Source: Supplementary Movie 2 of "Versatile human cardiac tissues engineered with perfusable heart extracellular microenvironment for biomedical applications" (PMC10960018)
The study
The authors build roughly millimetre-sized, spheroid-type human cardiac tissues by mixing cardiomyocytes and cardiac fibroblasts, both derived from human induced pluripotent stem cells, with human umbilical vein endothelial cells (2:1:1) in a hydrogel made from decellularized pig heart matrix (HEM). They test how this matrix and medium flow in a microfluidic chip affect the tissues.

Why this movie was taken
It is part of the functional assessment of the tissues by calcium imaging. One whole tissue is shown, from the HEM-Cf group (HEM hydrogel, then culture in a chip with flow on an axial rocker), on day 14 after fabrication. The grey signal is the calcium indicator Fluo-4, brighter when calcium rises; it does not by itself identify cell type. No electrical pacing is described for this recording. Single panel; the printed clock runs from 0 to 14 s. Scale bar 200 µm.

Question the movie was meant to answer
How does the calcium signal behave over time in this tissue, and how does its timing compare between different regions?

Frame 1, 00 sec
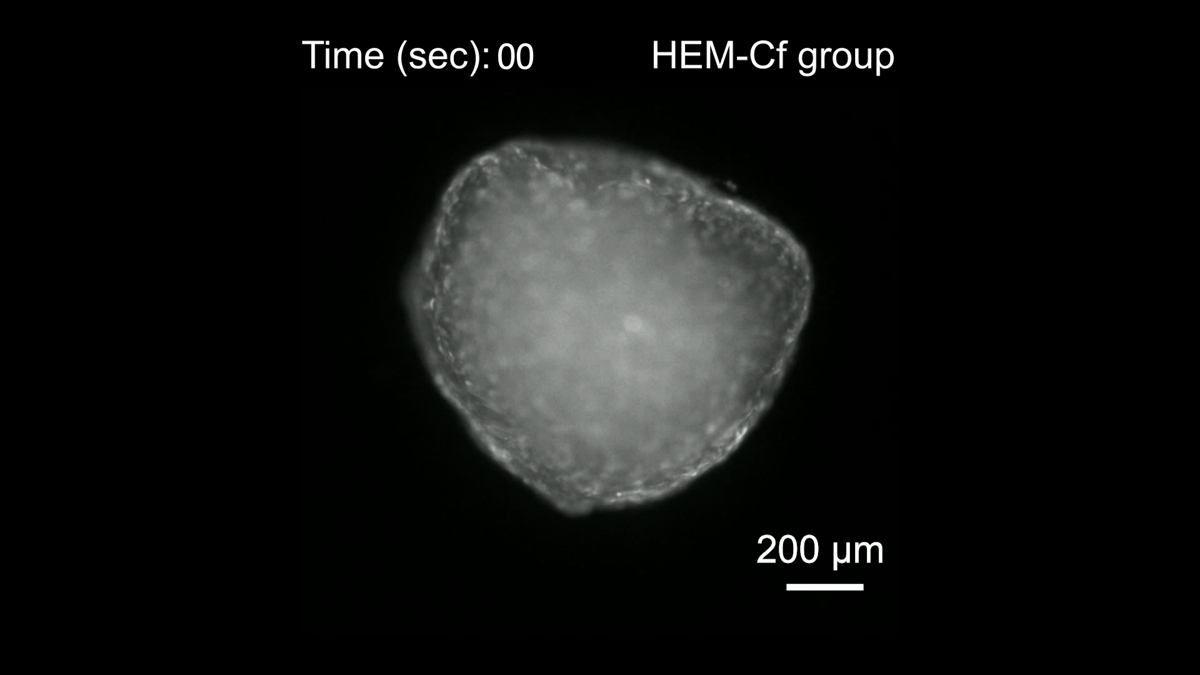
This tissue, about 1 mm across, is a dense co-culture of iPSC-derived cardiomyocytes, cardiac fibroblasts and endothelial cells in heart-derived matrix, and the cardiomyocytes are the cells expected to drive any rhythmic calcium signal. In cardiomyocytes generally, an action potential opens L-type channels, the entering calcium triggers more release from the sarcoplasmic reticulum through ryanodine receptors, and myofilaments contract until SERCA and the sodium-calcium exchanger clear the calcium. Immature iPSC-derived cells often fire spontaneously, and gap junctions pass the excitation to neighbours. With no pacing described, the recording therefore tests whether this tissue generates its own rhythm, and whether its regions rise together, in sequence or independently.

At the start, Fluo-4 reports dye-loaded cells throughout the visible tissue: the interior gives a broad, moderate signal, while thin, elongated bright cells lie along the margin, probably fibroblasts or endothelial cells, though the dye cannot identify them. The interior looks hazy because light from many cell layers overlaps, so brightness differences between core and rim partly reflect thickness and dye loading rather than calcium level. A single frame cannot show whether the cardiomyocytes are at rest or partway through a transient; later frames must supply that baseline.

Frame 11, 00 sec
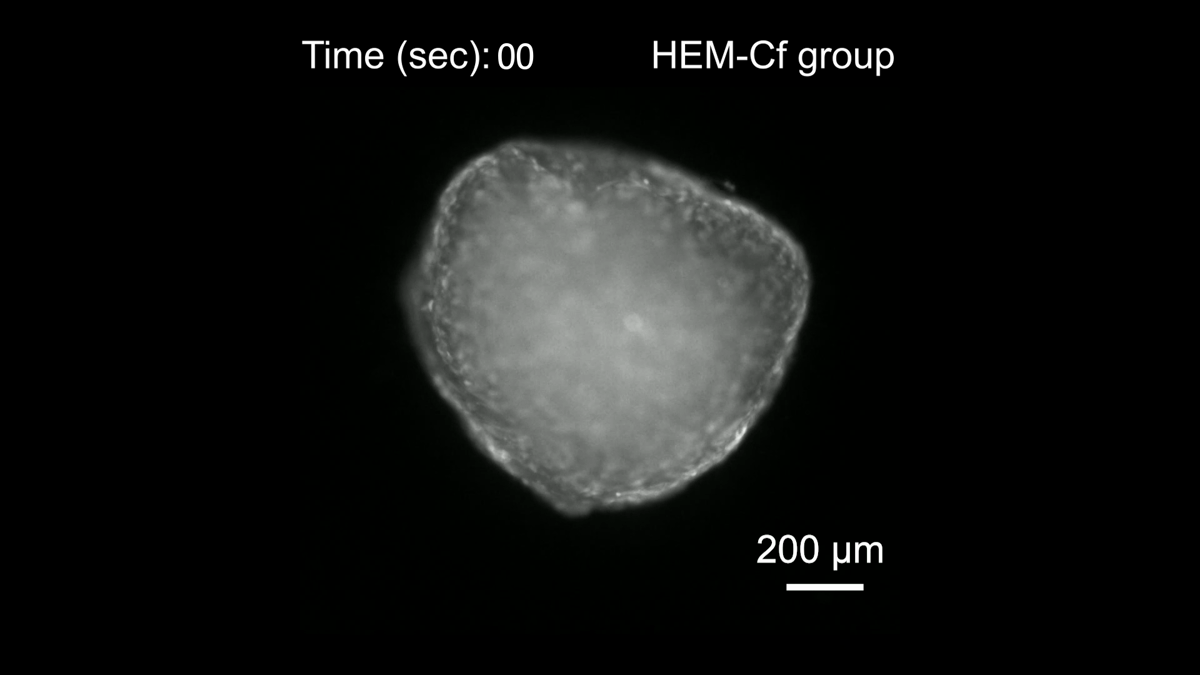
The cardiomyocytes finish clearing calcium from a beat that began before the recording, then launch a new calcium transient. Fluo-4 falls for about a third of a second, by nearly half of a full beat's swing, while one flank moves back outward by about 11 µm, so the first frame showed a partly decayed, still contracted tissue rather than rest. The signal then climbs through almost its whole range in under 0.1 s, in margin and interior. That abruptness fits L-type entry plus ryanodine-receptor release, both of which spontaneous transients of iPSC-derived cardiomyocytes need [PMC3069979]. With no pacing described, the trigger is probably a spontaneously firing group of cardiomyocytes.

The rise is not quite simultaneous. When the flank that had been relaxing is already about three-quarters risen, the centre is about halfway and the opposite shoulder about a quarter, and the outline has moved less than 1 µm. This suggests a fast wave crossing from that flank, although camera readout order could produce a similar offset. In other iPSC-cardiomyocyte sheets, conduction at about 10 cm/s [PMC7844414] would cross a millimetre in about 10 ms.

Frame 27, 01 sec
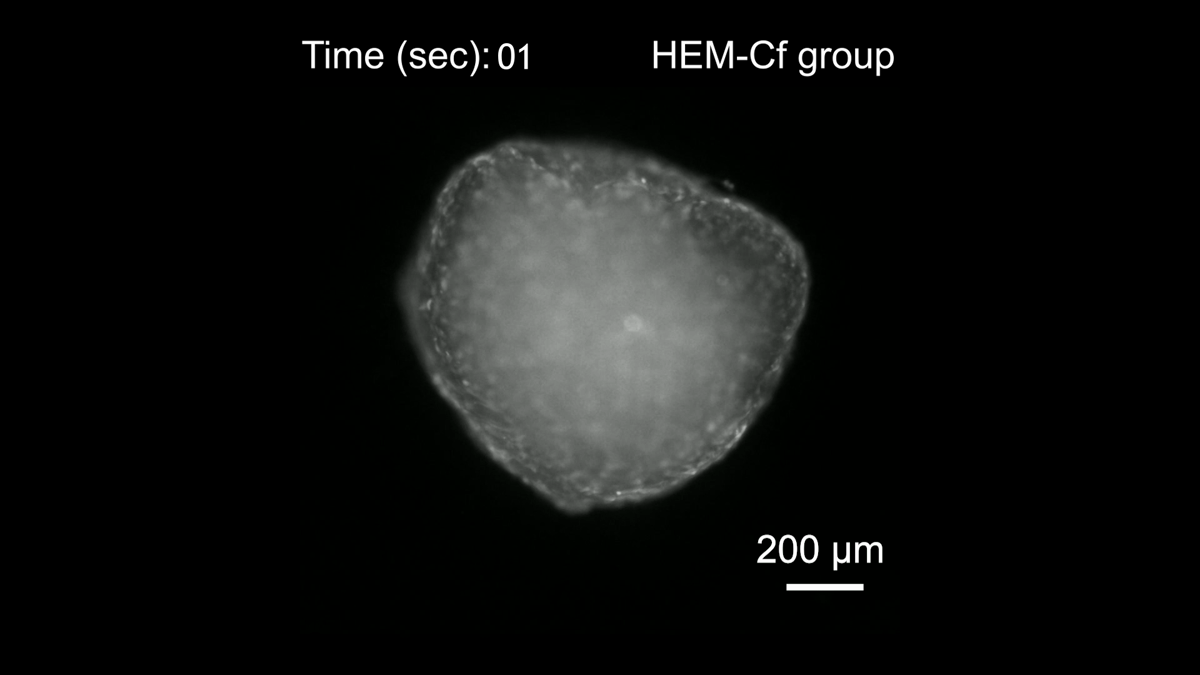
The cardiomyocytes contract and relax as this transient runs its course, and the calcium signal is now at its lowest. Fluo-4 holds near its peak for about 0.2 s, then fades over roughly 0.4 s in margin and interior alike. A sudden rise followed by a slower, graded decline fits a cardiomyocyte transient: release channels open almost together, whereas SERCA and the sodium-calcium exchanger must pump the calcium away. Bleaching alone would not explain the preceding upstroke; another rise will be the stronger test.

While calcium is high, the flank that brightened first is drawn inward by up to about 18 µm, and the opposite edge and lower margin bulge outward by about 11 µm, with the largest displacement near the end of the plateau. The outline then recovers as the signal falls, as expected if calcium switches on the myofilaments and its removal lets them relax. Edges that move this far also change brightness simply by moving, so the steadier interior is the safer guide to calcium. Thin rim cells stay visible as the glow recedes, so part of their brightness is probably resting dye signal.

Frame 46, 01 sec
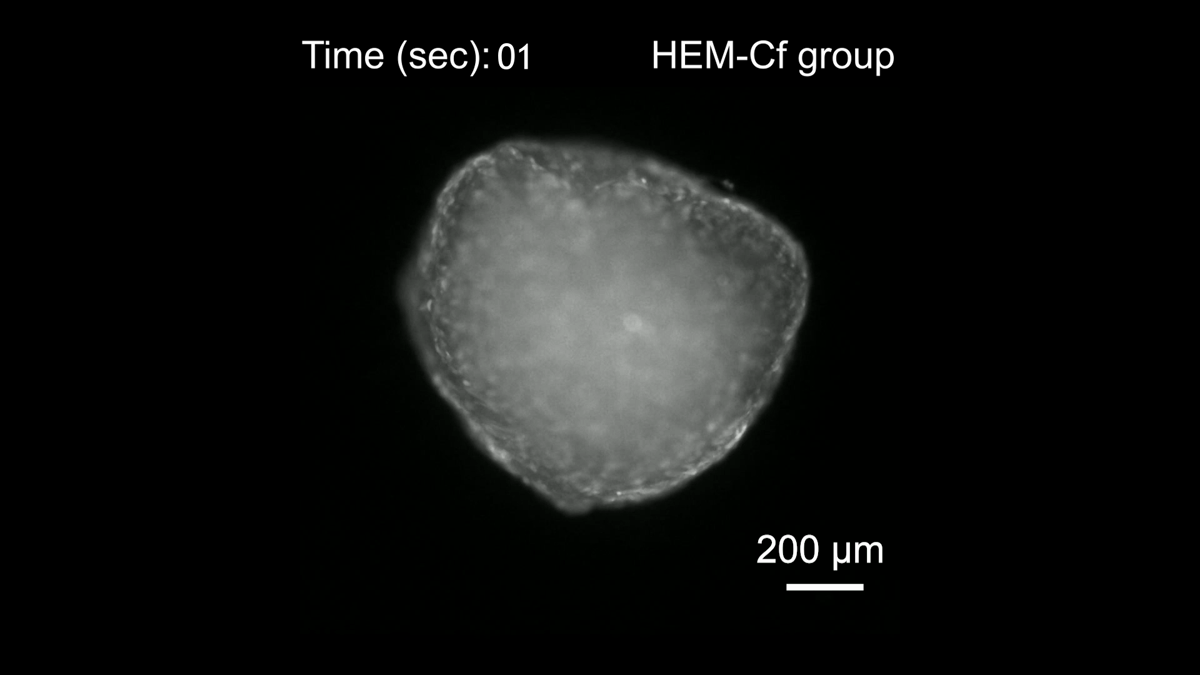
The cardiomyocytes complete a second calcium transient and begin a third, so the tissue is generating a repeating rhythm. Fluo-4 climbs quickly from its low level, stays high briefly, then fades gradually to near baseline before rising again in the current frame. This repeat is the test the earlier notes asked for: bleaching or dye drift cannot explain a signal that recovers and rises again. The two upstrokes are about 0.75 s apart, and with no pacing described the drive is probably spontaneous.

The decline returning close to its starting level suggests that SERCA and the sodium-calcium exchanger clear most of each release before the next excitation. Every visible region takes part, but with the same order both times: in the current frame the inward-drawn flank is most of the way through its rise and the opposite shoulder only about a third, with the outline still relaxed. That favours one excitation spreading quickly through coupled cells, probably by gap junctions, over regions firing independently. During the completed beat the flank is again drawn inward and the opposite edge bulges, so movement adds to the rim's brightness changes once contraction is under way.

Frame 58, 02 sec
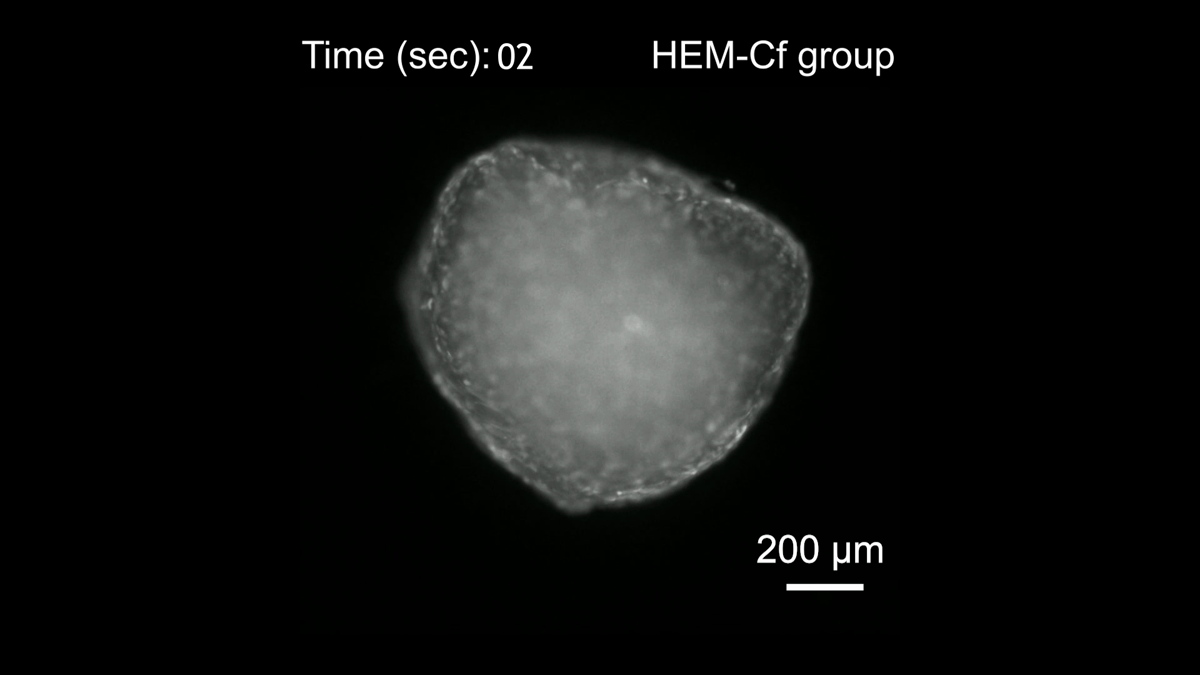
The cardiomyocytes complete the third transient that was starting in the previous frame, so the spontaneous rhythm continues. Fluo-4 climbs through the remaining half of its rise, stays near its peak for about 0.2 s around the turn of the clock second, then fades in graded steps; by the current frame about three-quarters of the swing is gone and the tissue is almost relaxed. Repeating this fast-rise, slow-fall shape suggests that the sarcoplasmic reticulum refills enough between beats to support another release, although Fluo-4 brightness is not a calibrated calcium concentration and store refilling is not measured here.

The shoulder that lagged at the onset catches up almost at once, and the interior then dims along with the margin, so this beat is shared across regions after a very short stagger. The strongest change lies along the lower flank, where elongated rim cells brighten at the peak and then dim. This edge also moves outward by about 11 µm with each contraction and has less background light behind it, so its large visible swing need not mark a pacemaker site.

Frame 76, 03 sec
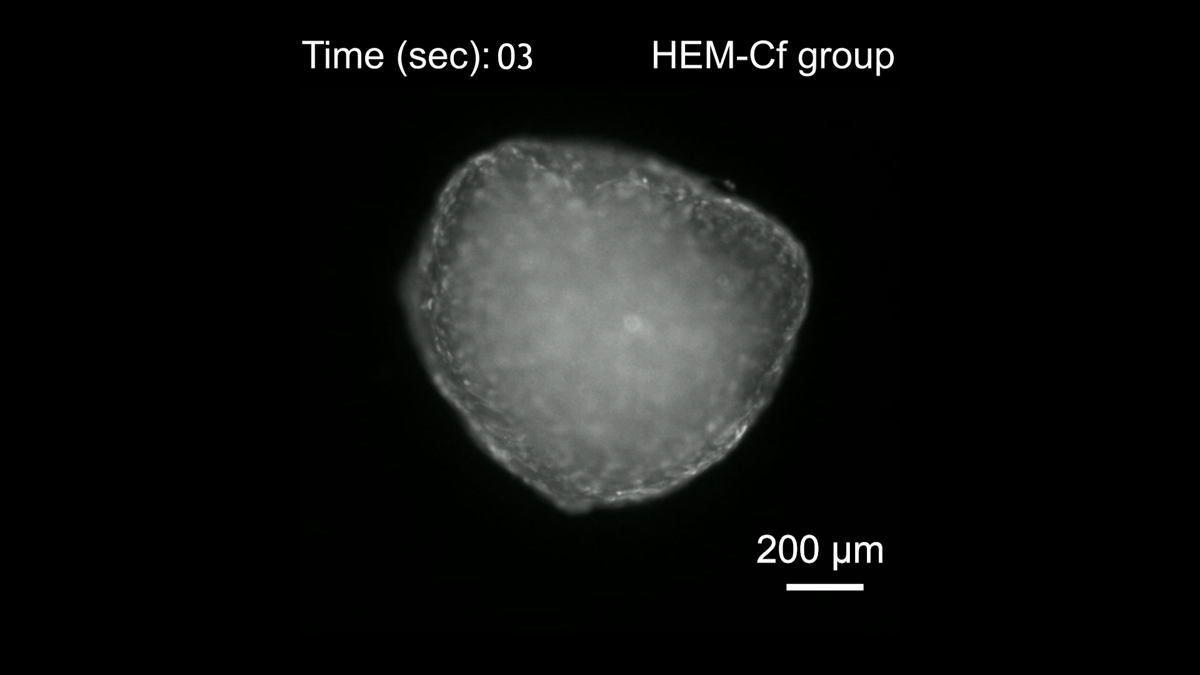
The cardiomyocytes run through a fourth calcium transient and return to a low level, so the matching brightness at the two ends of this interval hides a complete beat between them. Fluo-4 first falls the last quarter of the way from the third beat, climbs quickly late in clock second 02, then fades over a longer period into second 03. The upstroke comes about 0.75 s after the last, like the two before it, which strengthens the case for a sustained spontaneous rhythm.

Contraction accompanies the release. The brightening begins before the margin visibly moves; near the end of the calcium plateau one flank is drawn inward while the opposite edge bulges, and both recover as calcium falls. A central bright structure moves by less than 1 µm, which favours tissue deformation over whole-sample drift, and the order fits calcium activating the myofilaments.

The upstroke again starts slightly earlier on the inward-drawn flank than in the centre, and latest on the opposite shoulder. No region drops out, so a coupled network swept by one fast wave fits, with the leading flank as the likeliest side of origin.

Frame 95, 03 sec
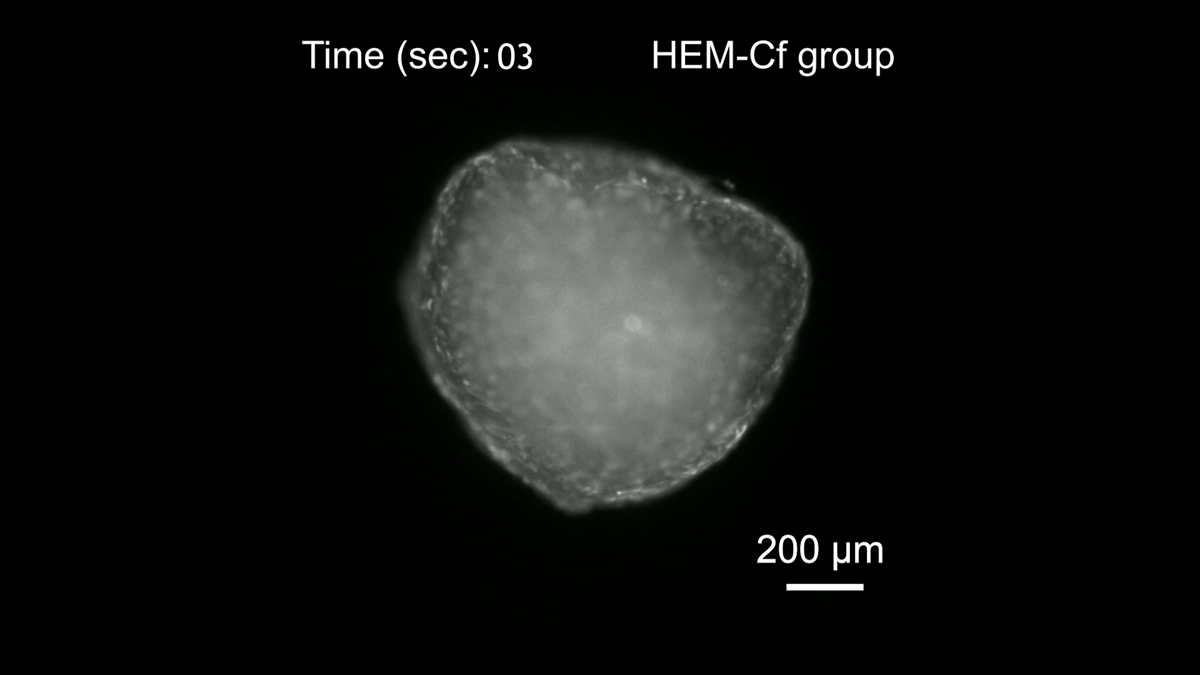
The cardiomyocytes finish clearing calcium from the fourth transient, then fire a fifth and return to a low level, slightly below where this interval began because more of the decay has run. Fluo-4 first dips further, rises quickly to a peak, then fades more gradually. Five upstrokes have now occurred, each about 0.75 s after the last, so the tissue beats very evenly at close to 80 per minute.

The movement repeats too: near the peak one flank draws inward and the opposite edge bulges. This deformation follows the start of the calcium rise and is still near its greatest as the signal begins falling, as expected while calcium-bound troponin and attached crossbridges sustain force. Recurrence with each beat makes incidental drift unlikely.

Interior and rim share the beat, and the inward-drawn flank again leads the opposite shoulder by a small fraction of the upstroke. A repeated order without a dropout favours one dominant rhythm entering from one side over independent regional pacemakers.

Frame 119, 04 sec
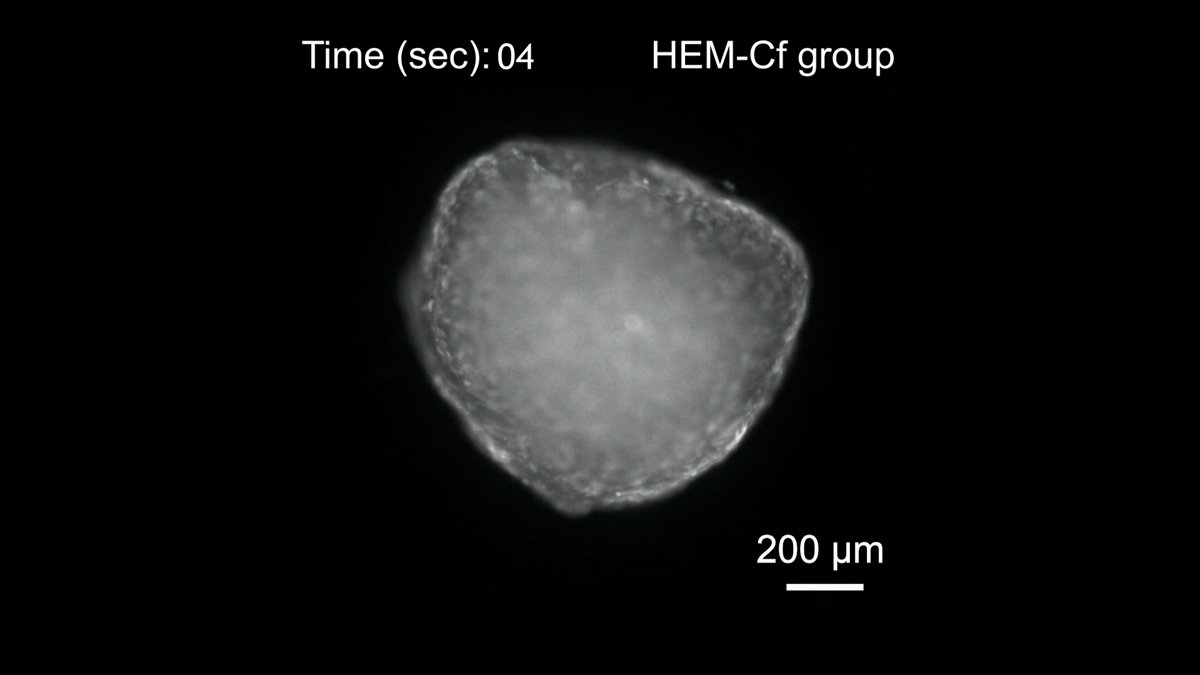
The cardiomyocytes complete a sixth calcium transient and begin a seventh, so the spontaneous rhythm holds steady at about 80 beats per minute, one every 0.75 s. Fluo-4 is low at the start, rises quickly near the turn to clock second 04, fades gradually, then jumps again within that same second. Each release follows a return to a similar low level, so calcium removal appears to keep pace with the rhythm.

The new upstroke separates calcium from movement: the signal begins to rise while the outline is displaced by less than 1 µm, and by the current frame it is nearly full although the inward-drawn flank has covered only about a third of its path. That order fits excitation driving contraction, and means that movement cannot explain the initial brightening.

The same still outline makes the regional order trustworthy as brightness change. At the onset the inward-drawn flank is about two-thirds risen, the centre less than half and the opposite shoulder about a fifth, so excitation probably enters from that flank and crosses quickly.

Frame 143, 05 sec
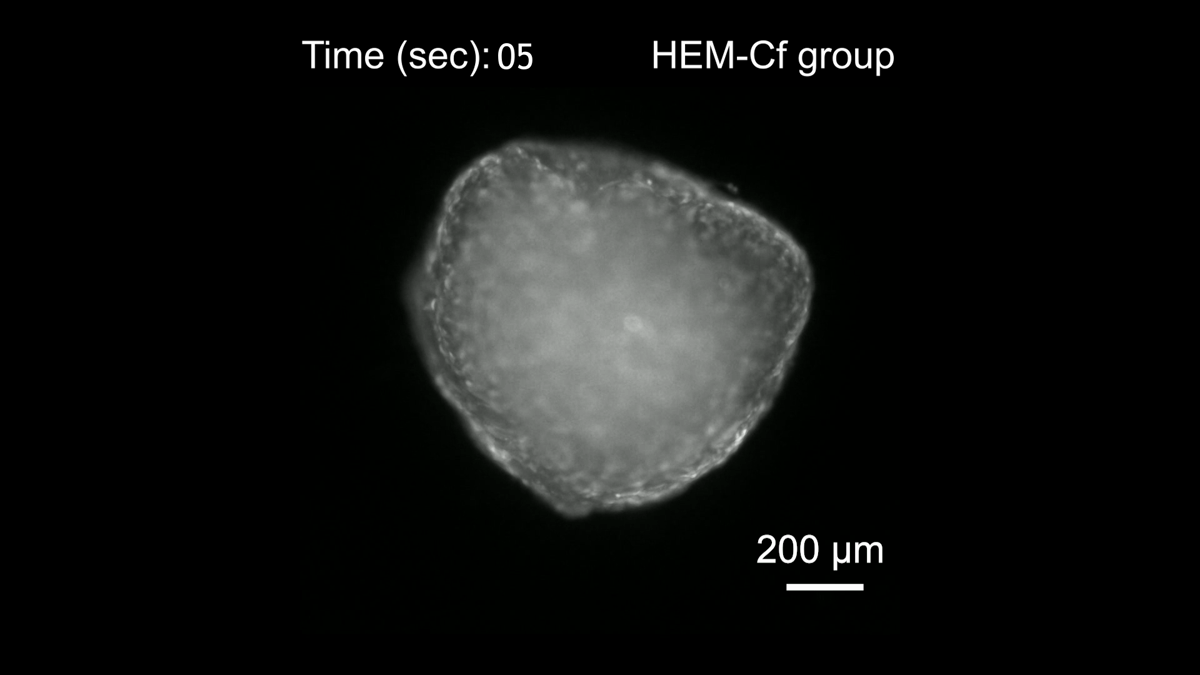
The cardiomyocytes finish the seventh transient and fire an eighth, and the interval ends with calcium just past its peak while the tissue is still contracted. Fluo-4 fades in graded steps to a low level, jumps abruptly around the margin and more faintly inside, then starts to dim by the current frame.

Contraction lags calcium in both beats. The signal reaches its plateau within about 0.1 s, whereas the inward-drawn flank and the bulging edge reach their farthest points only about 0.2 s after the upstroke, as the plateau ends. This delay is expected while calcium binds troponin and crossbridges develop force, and the unequal movement probably reflects differences in local stiffness, attachment or contractile cell content.

The beats stay about 0.75 s apart, or close to 80 per minute. The eighth upstroke again starts on the inward-drawn flank, which is more than halfway up when the opposite shoulder has barely begun. One rhythm spreading from one side within tens of milliseconds therefore remains the best reading.

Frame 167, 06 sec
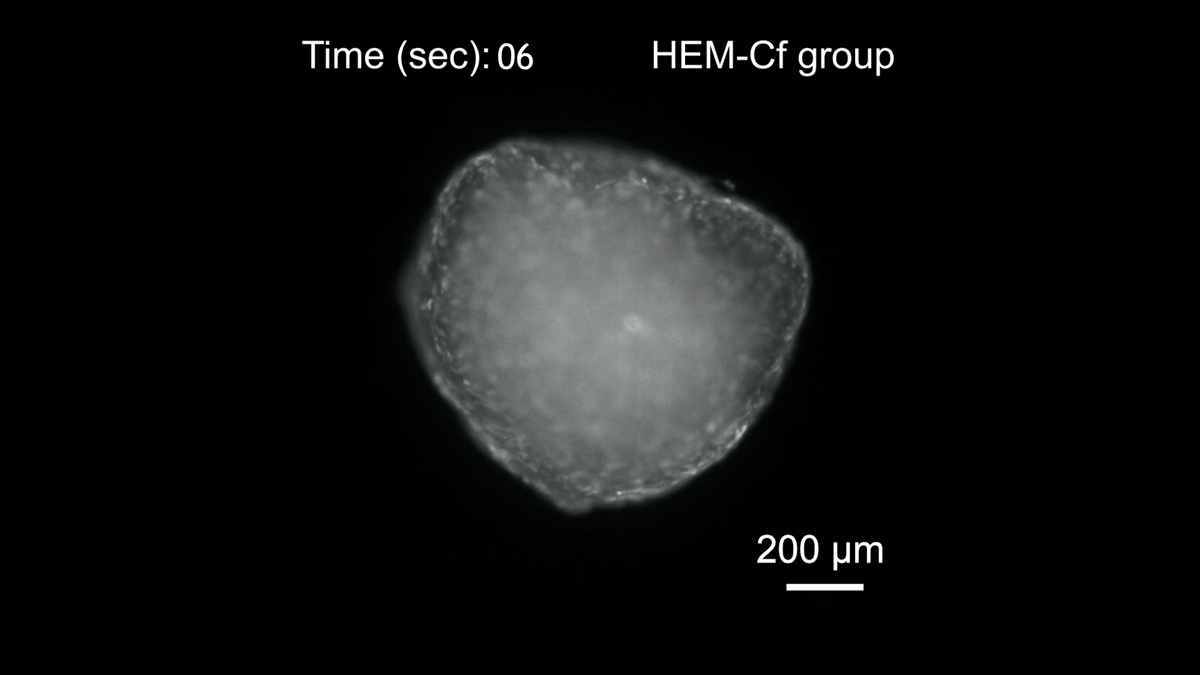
The cardiomyocytes finish clearing calcium from the eighth transient and, almost as soon as the decay levels off, fire a ninth that is nearly over by the current frame. Fluo-4 fades while the contracted tissue relaxes, jumps within about 0.1 s during clock second 06, and then declines several times more slowly than it rose. The interval between beats is still about 0.75 s, close to 80 per minute.

The mechanical lag seen before recurs: the bulging edge reaches its farthest point as the calcium plateau ends, and both flanks have almost recovered now. Signal and outline return close to their state at the same phase before this beat, so calcium removal and myofilament relaxation both appear nearly complete within each cycle, with no obvious diastolic build-up.

The onset again runs from the inward-drawn flank, through the interior, to the opposite shoulder, which has gained less than a tenth of its rise when the leading flank has gained two-fifths. This supports a coupled network activated from one side.

